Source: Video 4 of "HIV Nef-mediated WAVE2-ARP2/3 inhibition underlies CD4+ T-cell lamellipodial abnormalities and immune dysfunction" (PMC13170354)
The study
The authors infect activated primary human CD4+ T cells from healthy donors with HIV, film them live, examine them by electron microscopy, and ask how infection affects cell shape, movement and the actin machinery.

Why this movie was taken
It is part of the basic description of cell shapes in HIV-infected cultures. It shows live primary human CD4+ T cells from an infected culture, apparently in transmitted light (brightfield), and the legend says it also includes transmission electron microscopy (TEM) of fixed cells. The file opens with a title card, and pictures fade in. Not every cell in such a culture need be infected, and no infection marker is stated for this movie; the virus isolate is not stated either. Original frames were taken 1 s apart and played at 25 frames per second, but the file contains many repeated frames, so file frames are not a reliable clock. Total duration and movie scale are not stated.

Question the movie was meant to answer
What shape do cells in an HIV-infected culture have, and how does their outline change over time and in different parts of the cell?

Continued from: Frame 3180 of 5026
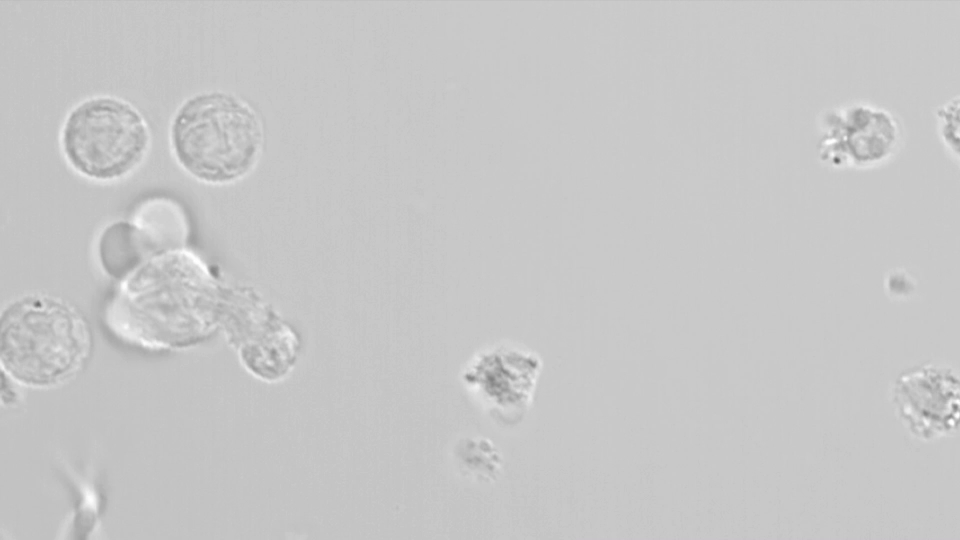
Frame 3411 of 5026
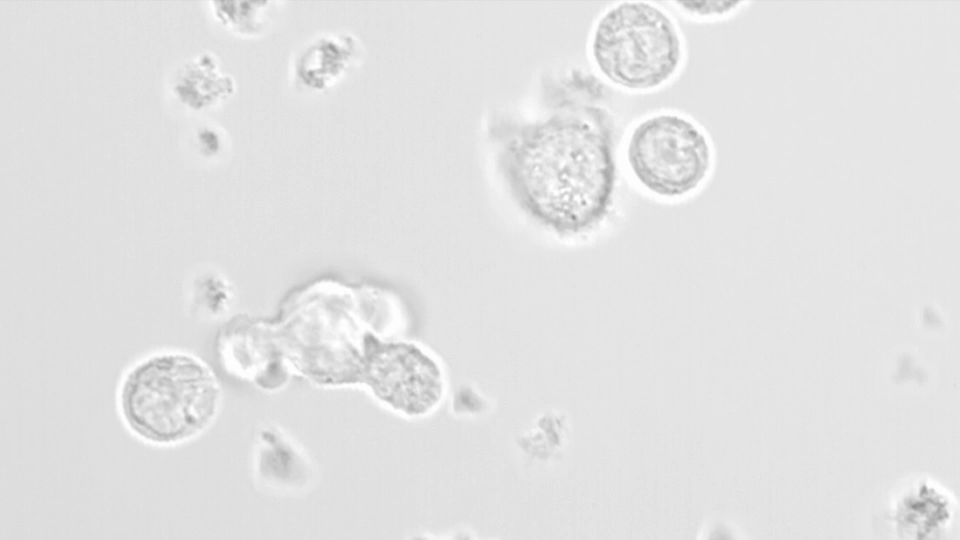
The polarized T cell clears its front of blebs and then rebuilds them, so the bleb zone resets while the axis persists. Clear domes first withdraw completely, leaving a smooth, tapered body, as expected if cortex reassembles and myosin tightens it. Several large domes then burst out around a smooth granular core. They shrink to one small bleb, followed by an irregular lobe, and now a chain of lobes plus a bulge on the flank nearer the rear. The rear thickens into a column, then compacts to a round, unblebbed knob on a short neck.

A larger spiky cell, rich in granules, barely shifts in the field and is probably adherent. Past it, the blebbing cell and several smooth round cells move together, and the cell gains almost nothing on the round cell ahead. This weakens my earlier case for migration: flow probably explains most displacement here. A second cell also gains and loses blebs, so the behaviour is not unique. Infection remains unshown.

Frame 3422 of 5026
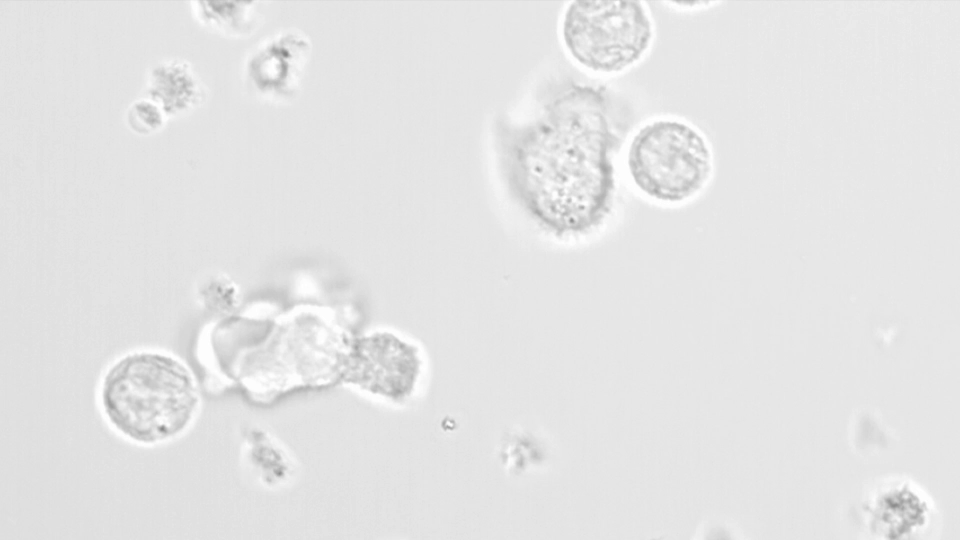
The T cell has replaced its chain of front lobes with one large, smooth-walled bleb, while the bulge beside the rear has shrunk or left the focal plane. The new bleb is roughly two-thirds as wide as the round cell ahead and free of visible granules. The granular body ends beneath it in a sharp, continuous edge, as expected if membrane has peeled off a persisting cortex and cytosol has filtered through. Merging of the earlier lobes could also explain it. A low bump lies on the lower flank, and a blurred bulge sits above or below the focal plane, so the protruding zone remains broad.

The rear stays granular and unblebbed, but turns from round to angular with a thicker junction to the body, probably through cortical tension or rotation. The round cell ahead shifts equally, so there is again no net advance to credit to blebbing.

The larger spiky cell, still in place, lengthens toward a fringed margin, probably spreading, though focus may contribute; a round cell stays beside it, perhaps attached.

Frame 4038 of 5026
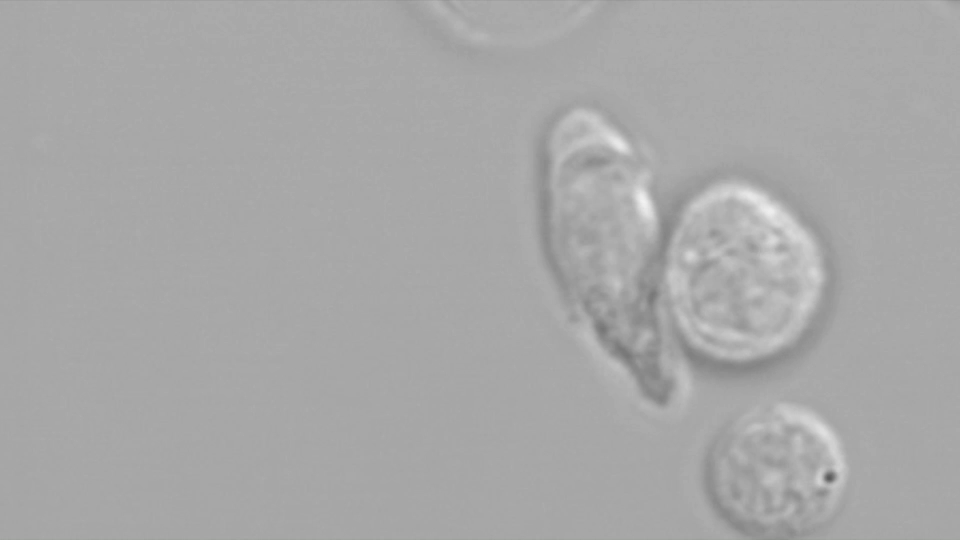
HIV particles accumulate at one organelle-rich corner of a second fixed T cell, clearer evidence of virus production than the earlier single particle. A pan along this cell shows mitochondria, Golgi stacks and a dense cluster, possibly a centrosome, behind the studded corner, then an intact nucleus, and at the opposite end pale, finely granular cytoplasm with few organelles, cut off by the picture edge. Short projections line its flanks. Virus therefore sits opposite the organelle-poor end. A closer view of the corner shows condensed, sometimes cone-like cores, as in mature HIV. Gag may be directed to a uropod-like pole, although captured virus could look similar.

Back among live cells, a polarized T cell keeps remaking clear front bulges, later including one on its flank. Its granular rear is mostly smooth, but a clear bulge briefly rises from the rear's flank and a lump at its end (about frames 3844–3853), then both vanish; the rear can thus bleb too. It gains no clear ground on a vacuolated neighbour, again weakening the migration case. The current, more magnified cell has a clear cap above a curved boundary, probably old cortex beneath a bleb, and tapers into a granular tail without a neck. The live cells' infection status remains unshown.

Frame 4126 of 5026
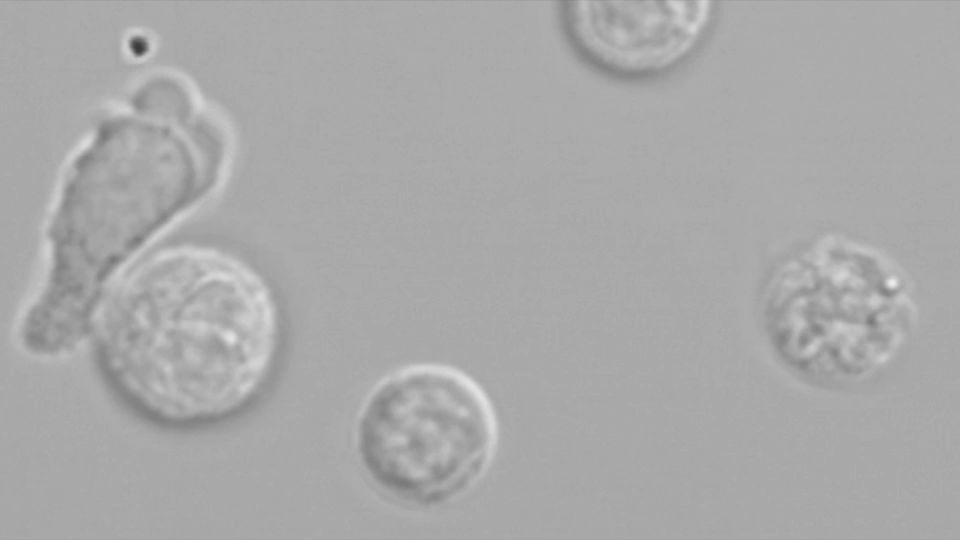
The polarized T cell rebuilds its front repeatedly around one stable axis, while its granular tail stays free of large blebs. The clear cap becomes a single round dome, then irregular folds and lobes. The body widens into two broad front lobes separated by a cleft, then narrows beneath a cluster of small blebs. Now a round bleb and a clear flank bulge lie outside a sharp granular edge, again fitting old cortex left behind as membrane detaches. The widening, with a column-like rear appearing behind it, suggests that internal contents also shift under myosin contraction, although rotation may contribute.

The cell slides bleb side first along its large round neighbour, by roughly half that cell's diameter or more, and its tail ends beside the neighbour's flank. Against the smaller round cell it gains almost nothing along its axis, so uneven flow explains much of this. The pair stays close despite the drift, possibly through adhesion; a virological synapse would be speculation. Infection remains unshown.

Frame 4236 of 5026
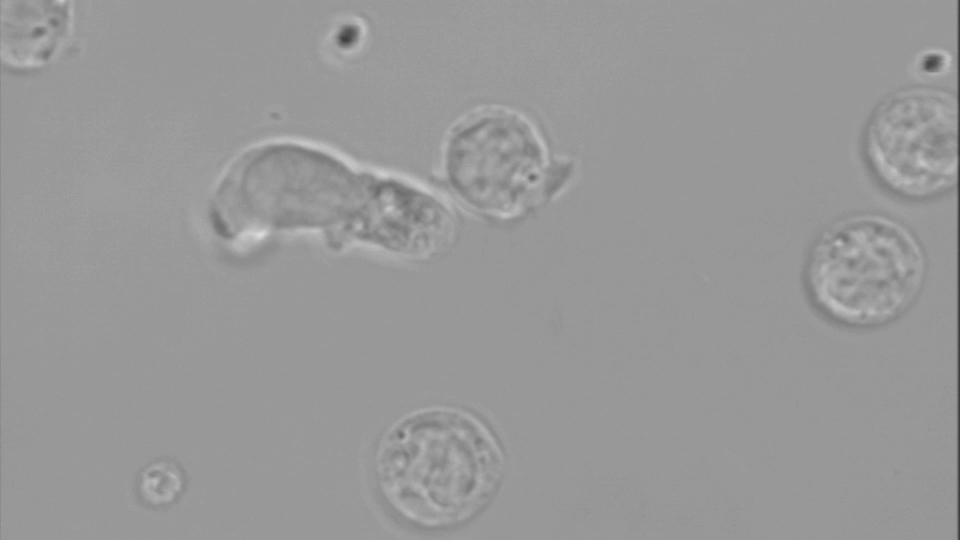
The movie has cut to another polarized T cell, which keeps three regions in order: a clear, blebbing front, a smooth middle and a granular rear. The smooth middle is probably nucleus-rich, which would match the lobe–nucleus–organelles order in TEM, though the curved edge inside it could also be old cortex.

The front passes from a single round bleb to two broad clear caps, then bursts into several separate blebs as it widens. These have since withdrawn to a low cap and then a smooth, curved clear front, as expected if actin reassembles and myosin tightens the cortex. The rear stays free of large blebs, but a small knob now appears at its junction with the body, so protrusion is not strictly confined to the front.

The round neighbour closes on the rear until they touch or overlap, and the blebbing cell gains no consistent ground on other cells, so differential drift explains most displacement. A nearby round cell had granules clustered at one edge without blebs, so organelle asymmetry alone need not bring blebbing. Infection remains unshown.

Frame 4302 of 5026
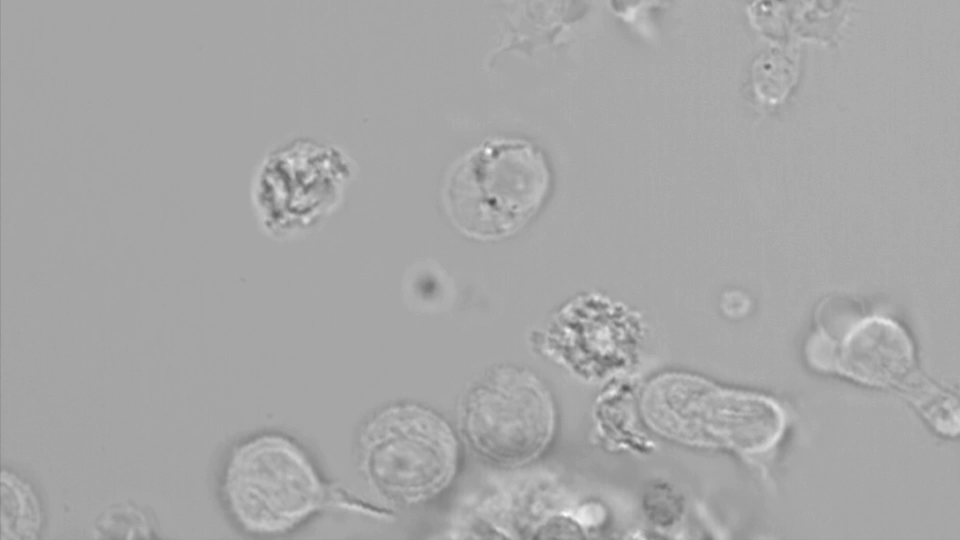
This polarized T cell again rebuilds only its front, while its granular rear shortens from a tail into a broad, unblebbed column. A round bleb swells on the front's inner bend and is absorbed, the clear zone turns angular, a dome rises on the opposite flank, and then several low lobes appear around the front. This fits repeated membrane detachment at shifting sites, followed by cortical repair. The junction knob also comes and goes, so it was a transient protrusion. The rear separates from its round neighbour, but the cell gains no ground on most neighbours, so shared drift explains its displacement. One round neighbour briefly raises a fringed edge, then rounds up; "smooth" cells therefore remodel their cortex too, without stable polarity.

The movie then cuts to another field. One cell pairs clear domes with a granular knob on a long neck, repeating the polarity, and another trails a thin, spike-like process. Coarsely granular, rough cells nearby are probably dying; none resembles the blebbing cells. Infection remains unshown.

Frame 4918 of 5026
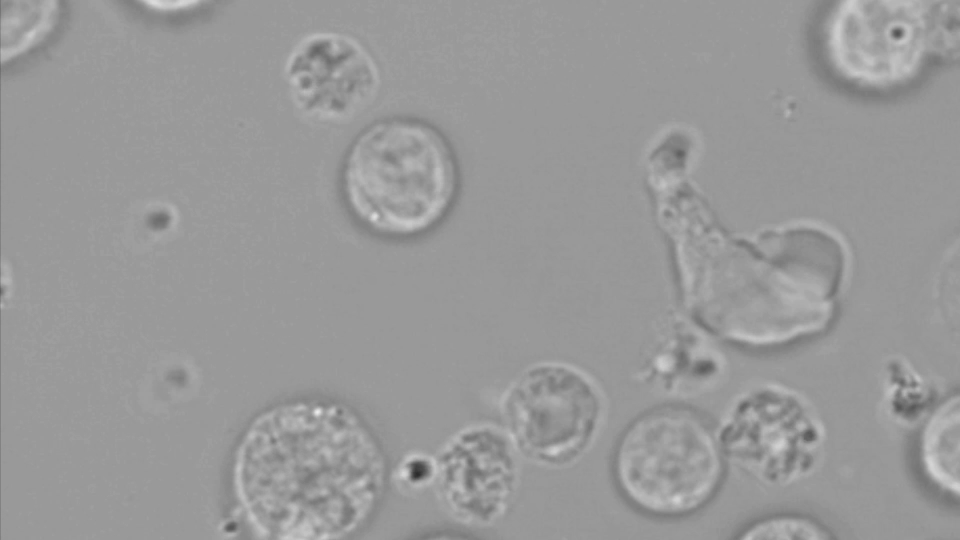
The culture now shows several polarized T cells at once, so the pattern recurs, but in two forms. In the smaller blebbing cell, paired clear domes become caps, re-form, then collapse into folded, spiky veils, while its granular knob never blebs. A larger cell pairs domes with a thick granular column that compacts into a knob on a neck, again probably by myosin contraction.

A third, flatter cell instead spreads fine spikes and thin, fringed veils without smooth domes, and turns its broad front well away from its first direction. These are probably actin-driven lamellipodia, as in the authors' uninfected cultures, so polarity does not require blebbing. An elongated neighbour rounds up. The small cell shifts past round neighbours largely oblique to its axis, leaving flow plausible.

In the next field, a tapered cell lying among round neighbours cycles its front through caps, paired domes, a broad lobe and folds, while its granular tail keeps a dense tip; a tiny bulge appears on its flank. After another cut, the current cell carries a clear dome nearly as wide as a round neighbour, outside a sharp body edge, and tapers into a granular tail ending in a dense knob. Infection remains unshown.

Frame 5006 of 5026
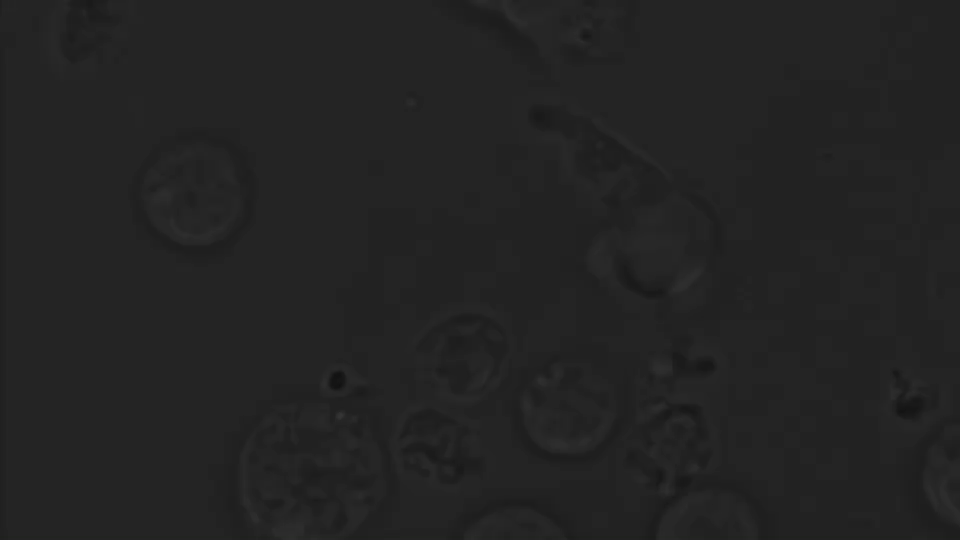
This last T cell empties and refills its bleb zone while its granular tail never blebs. The large dome becomes angular as two small blebs emerge on the far side of the front. All then withdraw, leaving a smooth, tapered body, as expected if cortex reassembles and myosin tightens it. An angular veil follows, then one small round bleb, and now, as the picture fades, a rounded front with bulges on both flanks. Membrane detachment probably moves to whichever patch of front cortex is weakest. The tail swings and thickens but keeps its dense terminal knob.

The cell shifts relative to its round neighbours, but in different directions for different ones, while the large granular cell stays put and is probably adherent; drift can explain the movement. A cell at the field's edge also gains and loses folded margins.

Across the movie, stable polarity with a repeatedly rebuilt front is well supported. Migration by blebbing is not, and without an infection marker or uninfected control, neither is a link to HIV in the live cells.

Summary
The polarized T cell keeps one front–back axis while repeatedly rebuilding its front. Cytoplasmic pressure probably inflates clear domes where membrane leaves the actin cortex; actin reassembly and myosin then likely crumple and withdraw them. Times are file frames, because repeats make the clock unreliable.

Early live cells (to 694) were mostly round; one long cell drew in a pointed process and extended it again opposite a lasting granular end. At 738–837 one cell blebbed opposite a granular, uropod-like knob. TEM (837–2388) followed one cell without a cut from a ribosome-filled lobe, past the nucleus, to a pole holding mitochondria, Golgi and a centriole. From 2399, live cells again paired both ends. One cell alternated domes with a spiked skirt (by 3037), shifted bleb sites, emptied its front and refilled it (3092–3422). TEM before 4038 showed a virus-studded, organelle-rich corner opposite an organelle-poor end. Later cells repeated the cycle, including complete withdrawal before the final flank bulges (5006). Rears lengthened, thickened or compacted, and rarely bulged.

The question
Partly answered. Many cells are round; a recurring minority are elongated or pear-shaped, with a clear, blebbing front and a granular tail or knob (738, 3037, 4038, 5006). The front changes repeatedly between domes, caps, folds and smooth contour (3092–3422, 4126–4302), while the rear deforms more slowly. TEM shows both poles in one cell (838–946) and suggests that cytosol fills the lobe (2069). The separation is not absolute: a bulge rose briefly from a granular rear (3844–3853), a junction knob came and went (4236), and a flatter cell before 4918 ruffled without domes. Rates, cell frequencies and net migration remain unsettled.

This movie has no live infection marker or uninfected control, so it cannot attribute these shapes to HIV by itself. In the authors' companion recordings, reporter-positive infected cells carry such bulges beside ruffling reporter-negative cells, and uninfected cells given the Arp2/3 inhibitor CK-666 are shown under the same two phenotype names. Lowering Arp3 in mouse cytotoxic T cells also gives balloon-like leading-edge blebs [PMC7028084]. Weakened branched actin at the front is therefore a leading candidate, though nothing here reports Arp2/3 activity.

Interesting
1. Virus-like particles crowd one organelle-rich corner in TEM (shown before 4038), and the opposite end is organelle-poor. Gag may be directed to a uropod-like pole, as in other work [PMC2965768], placing virus opposite the blebs. Confidence is moderate for clustering, low for the link to blebbing. Test: image fluorescent Gag with PSGL-1 or CD43 in live cells, then correlate with TEM.

2. A sharp curved boundary persists beneath clear blebs (3422, 4038). It could be old cortex that excludes large organelles while cytosol passes, or the edge of the nucleus. Confidence is moderate to low. Test: co-image F-actin, membrane and DNA, and track actin's return under each bleb.

3. Vigorous front remodelling gives little consistent advance; drift explains much displacement (3411, 4236). Blebs may need confinement or adhesion to generate traction. Confidence is moderate for poor net movement, low for the cause. Test: compare infected and uninfected cells in flow-free confined channels and on ICAM-1, with and without myosin or Arp2/3 inhibition.

